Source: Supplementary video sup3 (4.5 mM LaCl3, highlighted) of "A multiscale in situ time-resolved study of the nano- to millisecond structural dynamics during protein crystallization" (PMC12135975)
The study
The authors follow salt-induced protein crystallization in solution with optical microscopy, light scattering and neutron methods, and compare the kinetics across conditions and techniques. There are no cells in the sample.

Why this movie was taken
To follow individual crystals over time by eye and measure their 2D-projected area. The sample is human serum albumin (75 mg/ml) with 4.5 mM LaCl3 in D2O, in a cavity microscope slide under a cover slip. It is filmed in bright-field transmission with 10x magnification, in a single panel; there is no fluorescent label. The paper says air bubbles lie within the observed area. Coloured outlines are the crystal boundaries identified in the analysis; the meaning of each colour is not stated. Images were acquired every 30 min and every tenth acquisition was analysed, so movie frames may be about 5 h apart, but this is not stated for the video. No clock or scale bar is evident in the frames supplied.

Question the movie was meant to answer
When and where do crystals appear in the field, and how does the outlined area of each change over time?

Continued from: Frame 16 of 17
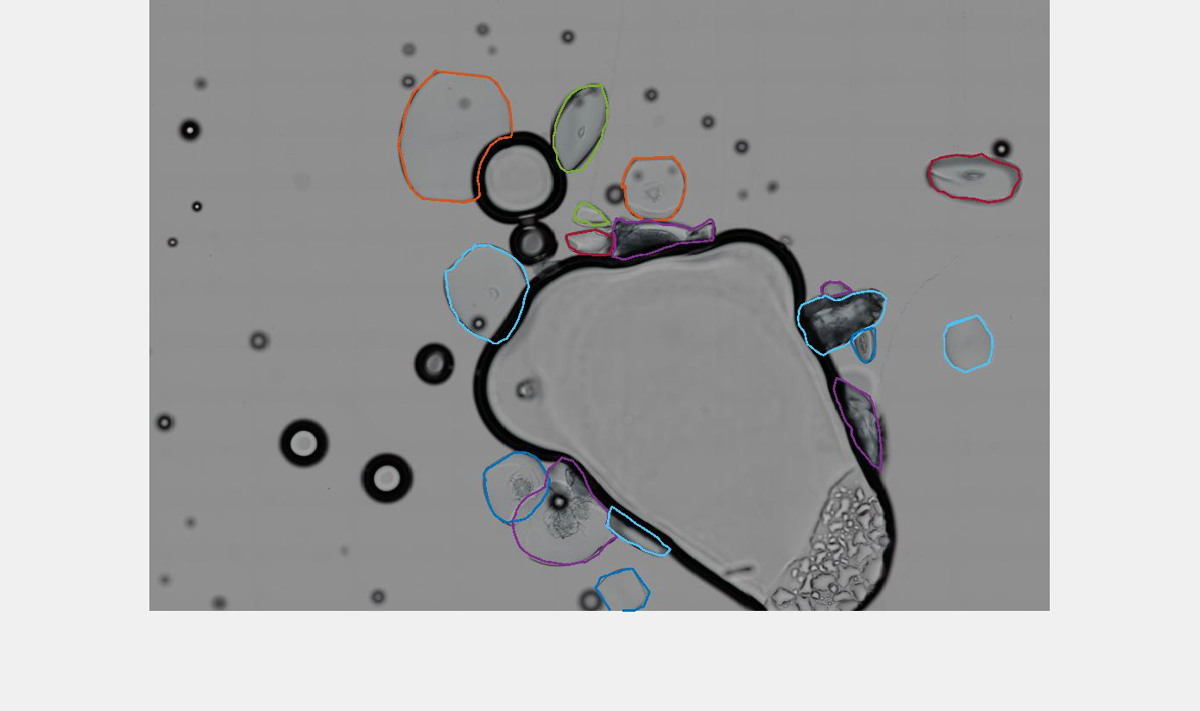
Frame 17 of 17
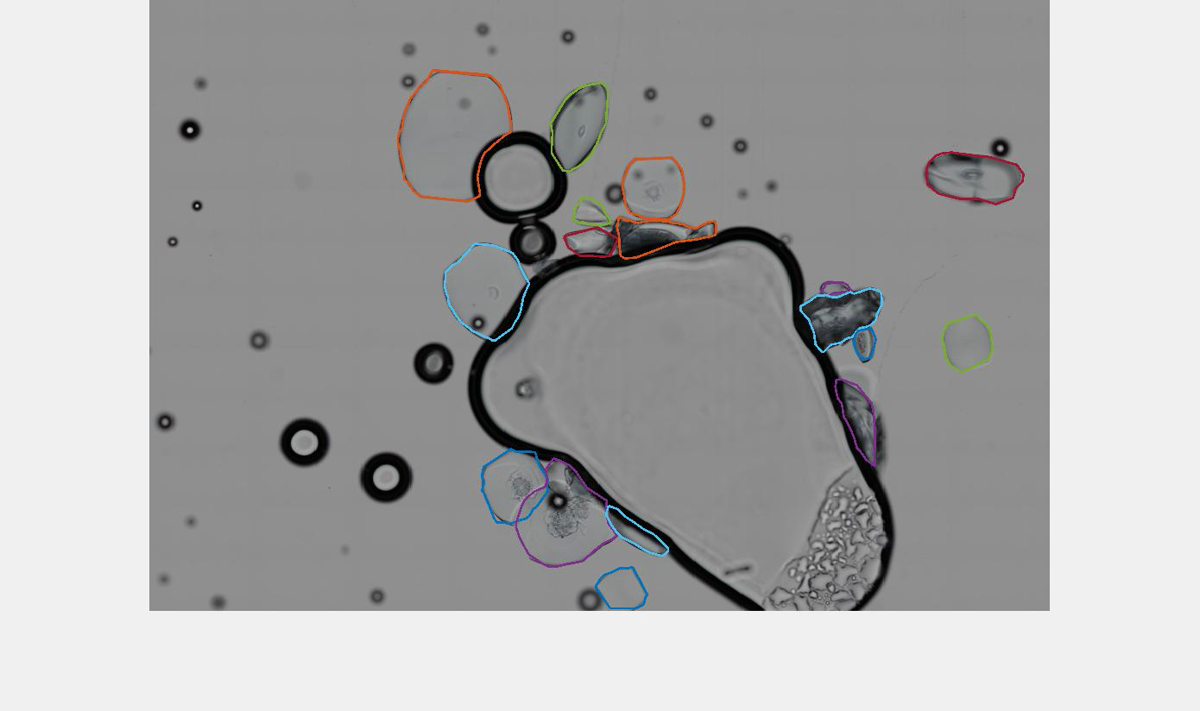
Albumin crystals are no longer gaining measurable protein, but the lattices already built continue to deteriorate. The elongated crystal far beyond the far flank, which had one thin streak from its end, now also has a crack line across its middle, through or beside its small core, with dark patches where it meets both margins. The earlier streak is therefore a real crack and fracture is spreading through the crystal. It lies far from the biggest bubble, so bubble pressure cannot explain all the damage. Internal strain or a slow change in the solution, such as evaporation, is more likely to contribute; loss of water is known to alter protein lattices (PMC4854313). A small air bubble touching its edge could also add local stress. Its slightly larger outline probably reflects this damage or redrawing, not growth.

The largest and isolated crystals remain unchanged within tracing error, and the crest fragments stay put. The two cracked far-flank crystals look much as before. The biggest bubble creeps farther on its near side.

Overall, most crystals had appeared by about three-tenths of the elapsed time, and growth had nearly stopped by about three-fifths of it, because the first two gaps between frames are longer than the rest. Later area changes mostly record fracture, deformation and tracing.

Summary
Human serum albumin is negatively charged near neutral pH. From other work, trivalent cations bind its surface carboxylates and make molecules attract, so ordered contacts can form crystals; in albumin crystals grown with yttrium most contacts are protein to protein (PMC10698144). Here albumin began mostly in solution, with granular patches around the biggest bubble (frame 1). Crystals appeared at scattered sites, mainly by frame 4, as the patches thinned; these patches were probably protein-rich droplets feeding growth, though bright field cannot identify them. Most edges advanced at a nearly constant rate to about frame 5, slowed by frame 6, more sharply by frame 8, and only crept by frame 10, as expected if dissolved albumin was falling toward its solubility. Nucleation stopped earlier than growth, and facets emerged as growth slowed. From frame 11 established crystals cracked one after another: one on the bubble's upper far flank (by frame 11), the crest crystal (by frame 13), one on the lower far flank (frames 13 to 16) and the elongated crystal beyond the far flank (frames 16 and 17). The unhighlighted version shows that frames 1 to 3 are spaced twice as far apart as later ones, about 10 h and then 5 h if its frames are 30 min apart; growth then occupied roughly the first 55 h of about 90 h.

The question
The movie answers this partly. It is clear on where, and approximate on when: outlined objects rise from three (frame 1) to about eight (frame 2) and fifteen (frame 4), both in open solution and along the biggest bubble. Only one of the three first outlines holds a visible speck; the crystal beyond the crest becomes visible about frame 2, and the isolated one between frames 2 and 3. Isolated crystals give the best area curves. From frame 4 to 10, the largest, beside the round bubble, grows to under twice its area, while the small one beyond the far flank grows about fivefold; both then nearly plateau, with slow creep close to tracing error through frame 17. Areas beside bubbles are unreliable because of overlap, redrawing and fracture, and the two extra crest outlines from frame 13 are probably fragments. Thickness is unseen, and without a scale bar absolute rates cannot be given.

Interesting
Granular material coarsened and vanished as crystals grew, clearing first around the near-flank crystals (frames 1 to 8), and crystals that began inside it have rough cores. It may be a dense liquid reserve that is partly engulfed and otherwise dissolves to feed crystals. I am moderately confident of the link, less of its identity, since bubble movement could also disturb it. Fluorescently labelled albumin, or a bubble-free chamber, would test this.

Several crystals, including the largest, the isolated one and the one just beyond the crest, change from rounded (frame 4) to straight-sided, mainly between frames 8 and 12, just as growth stalls. The crystals' own rims straighten, so this is not tracing style. I am confident of the faceting, moderately so that falling supersaturation causes it by making attachment more selective. Higher-magnification imaging at controlled supersaturation would test it.

Four crystals crack in turn, although the bubble edge beneath the crest crystal hardly moves and the elongated crystal lies far from it (frames 11 to 17). In the companion 4.875 mM movie, crystals along a bubble and one clear of it also develop dark internal lines. Internal strain or a slow solution change, such as evaporation, could damage the lattice. I am sure of the damage, unsure of its cause. Sealed, bubble-free slides compared with deliberately evaporating ones, followed by polarised light or diffraction, would help separate these.

